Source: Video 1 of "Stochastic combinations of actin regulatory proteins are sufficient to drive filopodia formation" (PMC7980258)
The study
The authors image fluorescently tagged actin regulators in filopodia of living Drosophila embryos, in several tissues, and compare them with filopodia-like structures grown in a cell-free system from Xenopus egg extract, alongside mathematical modelling.

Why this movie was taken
It is part of the basic description of Ena, an actin barbed-end polymerase, in leading-edge epidermal cells during dorsal closure. The embryo is late stage 14, with no drug or wound. Genotype: enaGFP, en-Gal4; UAS-cd8mCherry. Ena is tagged with GFP at its own gene locus (cyan), so it is not overexpressed. The membrane marker CD8-mCherry (magenta) is made only where engrailed-Gal4 is active, so other cells lack magenta. Single panel; each frame is a maximum-intensity projection of a laser scanning confocal z-stack. Frames are 15 s apart, 60 frames in the file (about 15 min if each is one time point); no clock is printed. Scale bar 10 µm. Representative of 12 videos from seven embryos.

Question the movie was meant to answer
Where is Ena in the leading-edge cells and their filopodia, and how does its signal behave over time as the filopodia move?

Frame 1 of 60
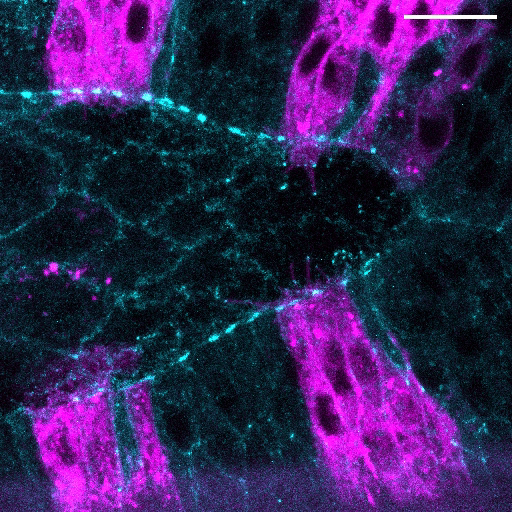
Two epidermal sheets are closing over the amnioserosa, the large flat cells between them, in the middle of dorsal closure. The gap is still tens of micrometres wide on one side and narrows toward the other, where the sheets converge at a canthus. From other work, closure is driven by amnioserosa contraction, a leading-edge actomyosin cable and zippering, with filopodia and lamellipodia helping the sheets align and seal (PMC9102720, PMC7665897). Engrailed cells, marked by CD8-mCherry, form stripes facing one another across the gap, and only their protrusions can be traced as membrane.

Ena binds actin barbed ends, speeds elongation and hinders capping, so it should sit where filaments grow. Here endogenous Ena is concentrated in regularly spaced spots along both leading edges, probably at junctions between neighbouring cells, where Ena is known to accumulate (PMC7665897), with weaker signal outlining amnioserosa cells. Near the canthus, marked cells on both sides already extend filopodia. Two of about 3 µm end in a bright Ena spot; the longest, about 6 µm, runs sideways along the edge without one. Small Ena puncta ahead of unmarked cells may be tips of filopodia whose shafts lack the marker.

One frame cannot link Ena to growth. The movie will test whether tip Ena persists, fluctuates or disappears as each filopodium extends and retracts.

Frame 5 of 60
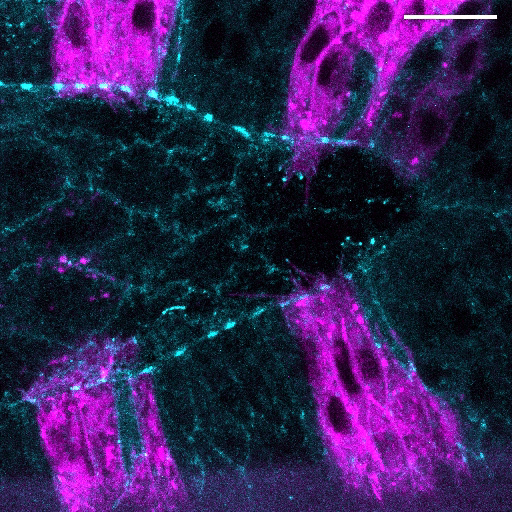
The leading edge now shows Ena behaving in distinct ways. At the probable cell junctions, Ena spots persist for the whole minute, while the protrusions ahead of them remodel. On the marked cells nearest the canthus in one sheet, the two upright filopodia have gone or swung aside within 30-45 s. An oblique one about 3.5 µm long follows and carries a tip Ena spot over three successive frames, as expected if Ena remains on its barbed ends. Tip Ena is not universal, however: a sideways filopodium of about 6 µm barely changes length and shows no clear spot. In the opposing sheet, the long filopodium keeps a bright tip spot for 45 s and then loses about half of it, while its tip reaches some 1.3 µm farther into the gap. Its extension therefore continues through a fall in Ena, which argues against simple stalling; fewer Ena molecules may suffice. A row of Ena puncta also decorates the broad membrane beside its base.

Ahead of unmarked cells, Ena dashes join into a continuous arc about 2.5-3 µm long. This is probably the edge of a broad lamellipodium, although an underlying amnioserosa cell could own it. The gap has not measurably narrowed.

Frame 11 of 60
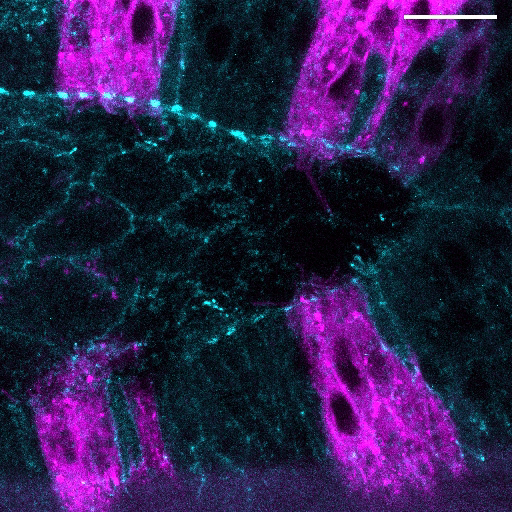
The leading-edge cells keep remodelling their protrusions, and Ena divides unevenly between neighbouring ones. On the marked cell opposite the sideways filopodium, a long filopodium with only weak tip Ena stands beside a shorter protrusion crowned by very bright Ena for 15-60 s of the interval. The bright one withdraws to the cell margin, still bright, and then disappears, while the weakly tipped one persists. Brightness therefore does not mark the survivor. The persistent shaft swings one way, then sweeps its tip about 4 µm toward the canthus over the last 45 s while its visible length grows to about 6 µm, though shafts this close together could be exchanged between frames. Across the gap, the sideways filopodium shortens from about 6 to 4 µm, again without clear tip Ena.

Ahead of unmarked cells, the continuous Ena arc bends, shortens and partly breaks into puncta while shifting 3-4 µm along the edge. This favours a moving protrusive edge over an amnioserosa junction; Ena there may be clustering on converging barbed ends.

Junctional Ena fades along the widest part of that sheet as amnioserosa outlines sharpen, probably because the edge leaves the imaged volume, so this is not evidence of disassembly. Clear gap closure is still not measurable.

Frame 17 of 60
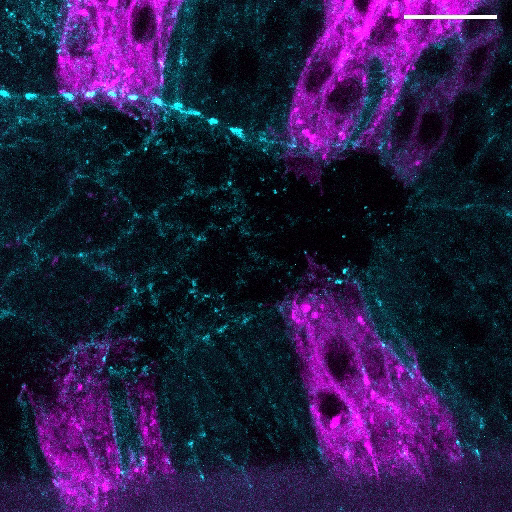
The marked cells near the canthus switch between protrusion types, and Ena rearranges with them. In one sheet, the long filopodium sweeps farther toward the canthus and then shortens. Its weak tip Ena drops to near background over the last 30 s, as it withdraws. A broad, pointed sheet spreads around its base in the last 15-30 s, and by the end only a spike of about 1 µm still stands out from the sheet's corner. The filopodium is thus partly engulfed by the advancing sheet, so its filaments may be joining the broader network, although retraction also contributes. The new sheet has little Ena at its points so far. Facing it, small spikes give way to a broad-based protrusion that rises about 4 µm and carries a modest Ena spot near its tip, consistent with Ena on growing barbed ends. The two do not touch.

In the unmarked neighbour, a fan of Ena-tipped fingers collapses toward the edge into a few bright puncta, so Ena can remain concentrated as protrusions withdraw; bright Ena alone does not mean growth. The earlier Ena arc re-forms briefly, then scatters into puncta within about 45 s. Junctional Ena persists along most of the opposite edge; its dimming nearest the canthus may reflect a depth shift.

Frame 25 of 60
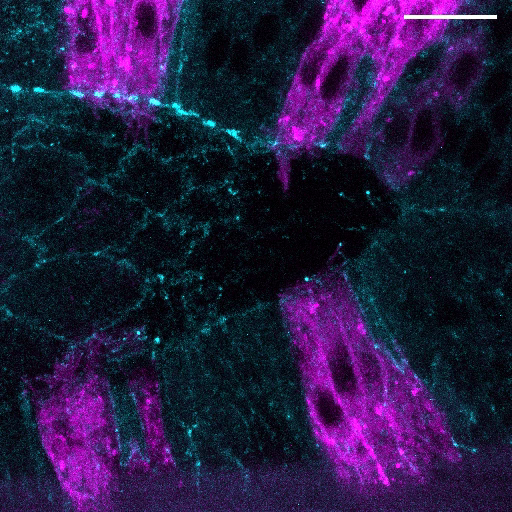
The marked cells now turn a broad membrane sheet into filopodia, and Ena becomes focused as they do so. In the cell nearest the canthus, the pointed sheet narrows within about 45 s into spikes. Its leading point gains bright tip Ena within 30 s, and the spikes that replace it stay tipped until 105 s. In the final 15 s the spot falls close to background although a straight shaft about 4 µm long remains. Focusing during narrowing supports bundling of the sheet's filaments, with Ena gathering where barbed ends converge, though new filaments may also contribute; the sudden loss shows that Ena can leave a tip without the shaft collapsing at once.

On the facing edge, a loose Ena cluster moves outward about 3 µm, then shifts sideways and withdraws, condensing into one compact spot at the cell margin. Such spots may be merging filopodial tips. Beside it, a thin filopodium leaning toward the canthus keeps its tip Ena throughout. At the distant stripe of the same sheet, Ena in the unmarked sliver between marked cells first forms a flat line, then bulges into a rounded outline and ends as a few spots about 2.5 µm farther out. This clustering accompanies advance, not withdrawal.

The canthus advances about 1 µm along the closure line, as zippering would produce, while the facing protrusions still do not touch.

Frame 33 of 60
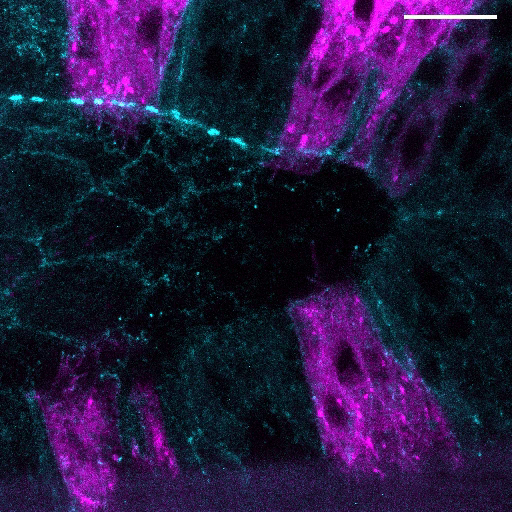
The marked cells near the canthus reverse the earlier conversion: filopodia give way to a broad sheet, so both protrusion types seem to draw on an actin network that is continually reorganised. The single shaft tilts toward the canthus and its tip Ena returns within 15 s. In the next frame no shaft is visible, and 15 s later two slender filopodia of roughly 4-5 µm stand in its place. This is either very fast collapse and regrowth or a movement through the imaged volume. These shorten as a lamellipodium spreads from the same edge, reaching about 2 µm deep. Ena is now only scattered puncta near its margin, perhaps because the barbed ends have dispersed.

Across the gap, the Ena-tipped filopodium swings about 3 µm away from the canthus and lengthens to roughly 4-5 µm. Its tip Ena fluctuates, then falls in the last 15 s to about a quarter of its earlier peak but stays detectable. Its shaft dims over the same frames, so depth could explain much of the loss. Ahead of unmarked cells, one Ena spot, finally trailing a faint line, persists for about 75 s with only about 1 µm net movement, probably a stable filopodial tip.

Both edges drift together by about 1 µm, and the gap between the facing stripes does not measurably narrow.

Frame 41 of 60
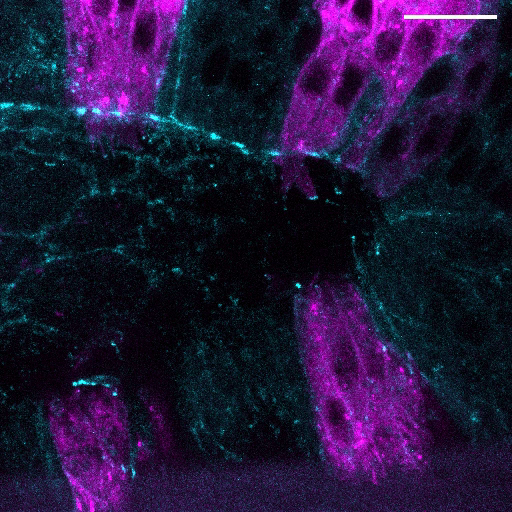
The marked cell nearest the canthus turns its shallow lamellipodium into spikes, then into a forked protrusion, and Ena follows the advancing front. Within about 45 s thin spikes emerge with Ena puncta at or near their tips. The membrane then fills in behind them, and at about 105 s Ena lines the front of a broad protrusion. By the end, that protrusion is a fork about 5 µm long, with Ena brightest at the tip of one prong. This gain in reach fits Ena concentrating where barbed ends elongate and converge.

Across the gap, the dim filopodium keeps a faint tip Ena spot while it can be seen and disappears within 45 s. Its shaft was already fading, so it may have left the imaged volume. New Ena puncta beside that cell condense into one compact spot. In an unmarked neighbour, a cluster resolves into an Ena-tipped shaft, while the stationary spot ahead fades after about 90 s.

At the distant marked stripe, scattered puncta join into a bright arc about 4.5-5 µm long. This is probably a lamellipodial edge, although depth change could contribute. Facing protrusions still do not touch, but the canthus advances about 1 µm.

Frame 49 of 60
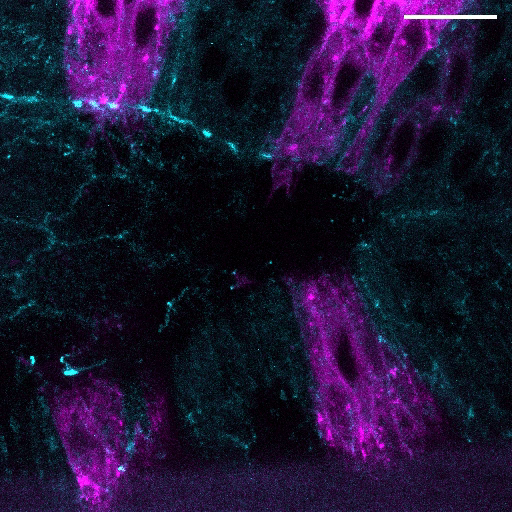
The marked cell nearest the canthus completes a reach-and-withdraw cycle, and Ena shows how a broad front becomes a tip. The fork fuses into a blunt protrusion whose front carries a continuous Ena band about 2.3 µm wide at 30 s. As the protrusion lengthens to about 7 µm and narrows, the band shrinks to 1.6 and then 0.9 µm by 60 s and becomes a brighter spot, its total signal falling much less than its width. This is best explained by Ena-bearing barbed ends being drawn together. At 75 s the protrusion swings away from the canthus with its tip Ena at its brightest. Within the next 15 s the spot collapses about tenfold and the protrusion shortens, ending as short spikes with little tip Ena. Ena loss thus coincides with withdrawal, though it could be cause or consequence.

At the distant marked stripe, the Ena arc peaks outward by about 3 µm within 45-60 s, collapses, then condenses into a bright hooked patch, again concentrating Ena without net advance.

Across the gap, the compact spot dims while moving outward. A sideways filopodium about 6 µm long, briefly continuous with the marked cell, carries Ena near its end; later only a membrane patch flanked by Ena puncta remains in view, probably its far part. An unmarked neighbour gains a curved Ena line. The gap between facing stripes narrows by 1-2 µm, though depth change may contribute; facing protrusions still do not touch.

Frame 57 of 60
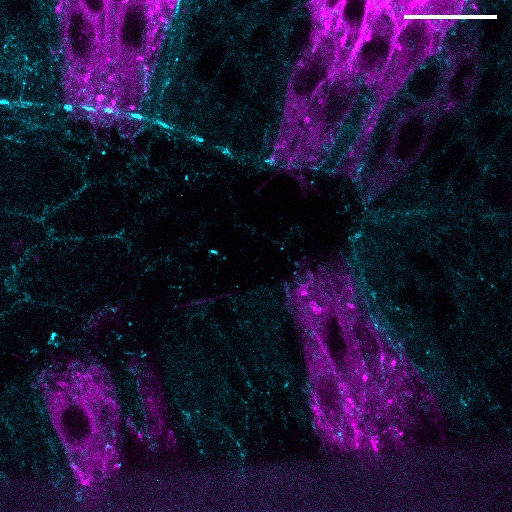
The marked cell nearest the canthus reaches out again before settling down. Within 15 s its short spikes become a narrow protrusion about 7 µm long with two Ena-tipped prongs, and Ena dims as it shortens over the next 30 s. At 30 s the facing cell raises a thin, weakly Ena-tipped filopodium, and the two tips come within about 3 µm but are not seen to touch. One filopodium leaning toward the canthus carries a bright tip spot at 75 s; by the end, the cell bears splayed filopodia with little tip Ena.

Beyond the facing cell, the sideways membrane protrusion draws into a slender shaft about 7 µm long, and its far end shifts some 6-7 µm farther along the edge. Ena marks that end for nearly the whole interval, well above the shaft behind it, and weakens only in the last 15 s. Ena therefore travels with this advancing tip, as expected of a polymerase on growing barbed ends, although the shaft's near end is out of view, so sliding or a depth change could also contribute.

In the unmarked neighbour, the curved Ena line moves about 7 µm outward and toward the canthus, breaks up, and condenses into a short dash, probably as protrusive-edge barbed ends regroup. At the distant stripe, the hooked patch splits within 45 s into compact spots ahead of the cell. Junctional Ena persists. The canthus advances by 1-2 µm and the facing stripes draw up to about 1 µm closer; nuclei coming into view show that depth is changing too.

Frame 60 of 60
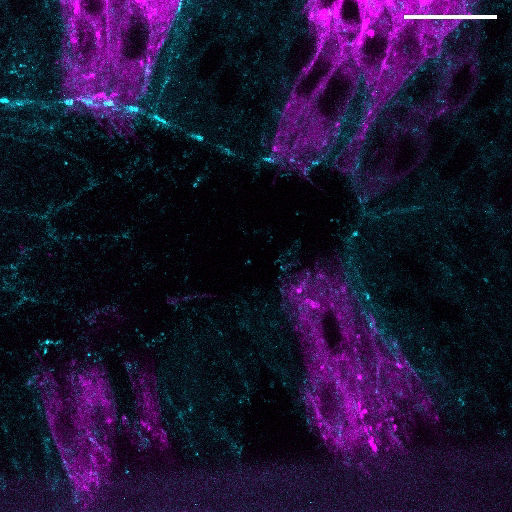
The leading-edge cells are still redistributing Ena as the movie ends. Ahead of the unmarked cell, the dash rounds into a bright spot, moves about 4 µm toward the canthus and is only faint by the end. Its Ena has probably dispersed, unless the tip left the volume. Next to it, a hazy Ena patch replaces a short dash at the margin of the marked cell near the canthus, perhaps a small lamellipodium from either cell.

The sideways shaft first reaches about 1.5 µm farther, then draws back at both visible ends and is about 5-6 µm long. By the end its tip Ena can no longer be told from neighbouring puncta. Weak Ena here goes with a tip that has stopped advancing, but with no continuous link to the cell in view, sliding or a depth shift remains possible; the shaft points at the marked cell, its likely owner.

At the distant stripe, Ena spots spread into a chain, then regroup into a short bright dash. Junctional Ena persists along the edge where it was strong. Nuclei fade in one sheet and sharpen in the other, so depth is still changing, and the facing marked cells have not visibly joined.

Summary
Leading-edge epidermal cells close over the amnioserosa while rebuilding their protrusions within tens of seconds, and Ena, a barbed-end polymerase, redistributes with them. Ena holds two patterns. Regular spots, probably at cell junctions, last the full 15 min along one edge, dimming by about 30% as the whole image also dims; on the other edge they fade progressively from about 2 min, widest part first, probably through loss of focus. At protrusions, Ena forms short-lived puncta, bands, arcs and patches.

Near the canthus, one marked cell swaps a filopodium for a broad sheet by 4 min, an Ena-tipped shaft by 5-6 min, a shallow lamellipodium by 8 min and an Ena-fronted fork by 10 min. The fork becomes a blunt front whose Ena band narrows from 2.3 to 0.9 µm as the protrusion lengthens to about 7 µm at 11 min; the tip spot then collapses with retraction. A second Ena-tipped reach follows at about 12 min. At the distant stripe, an Ena arc at 10 min becomes a hooked patch by 12 min.

The canthus advances about 6 µm in 15 min, roughly 0.4 µm/min, so the hole is shortening as zippering would produce. The facing stripes stay about 15-17 µm apart for 9-10 min, then come to about 12-14 µm, although focus shifts at the same time. Facing marked cells never visibly joined.

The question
The movie answers this partly. Location is fairly clear: Ena sits in probable junctional spots (frames 1, 11, 60), at many filopodial tips (1, 5, 22-24, 26-32, 50) and along broad protrusive fronts (40-44). Tip Ena fluctuates: it appears, moves with tips, merges, dims or disappears. It accompanies extension and then drops within 15 s as retraction begins in frames 43-47, and it rides the end of an advancing sideways shaft in frames 50-56. Yet a filopodium extends as its tip Ena halves (1-5), a shaft can briefly lose it (25), and bright Ena can remain as protrusions withdraw (8-9, 17). Ena brightness therefore does not simply predict growth here. Neuronal growth cones behave similarly: tip Ena tracks movement in some filopodia but not others (PMC5626553). Many protrusions lack the membrane marker, and changing depth and overall dimming make absent signal unreliable, so a firm correlation needs measurements across filopodia.

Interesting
First, junctional Ena outlasts many protrusion cycles, suggesting a pool separate from the dynamic tips, perhaps tied to actin cable tension. I am fairly sure of its persistence on one edge, unsure of its role. FRAP at junctions and tips, with laser cuts of the cable, would test this.

Second, Ena bands, arcs and fans repeatedly condense into compact spots (frames 17, 25, 43-45, 49). In frames 43-45 the band narrows with the protrusion and loses much less total signal than width, which favours converging filaments pooling their barbed ends. Elsewhere Ena may cluster by itself, since condensation occurs during both advance and withdrawal. Faster volumetric imaging of Ena with an actin marker, and with membrane labelled in every cell, would separate these.

Third, facing protrusions search without visibly meeting: at frame 51 two weakly to moderately Ena-tipped filopodia from opposite sheets come within about 3 µm. They may have missed in depth, or simply been too short. My confidence in the near approach is good, but its meaning is open. Deeper, faster stacks while the gap falls below twice the filopodial length would show whether first contacts are made by Ena-tipped filopodia and whether Ena is kept or lost on contact.

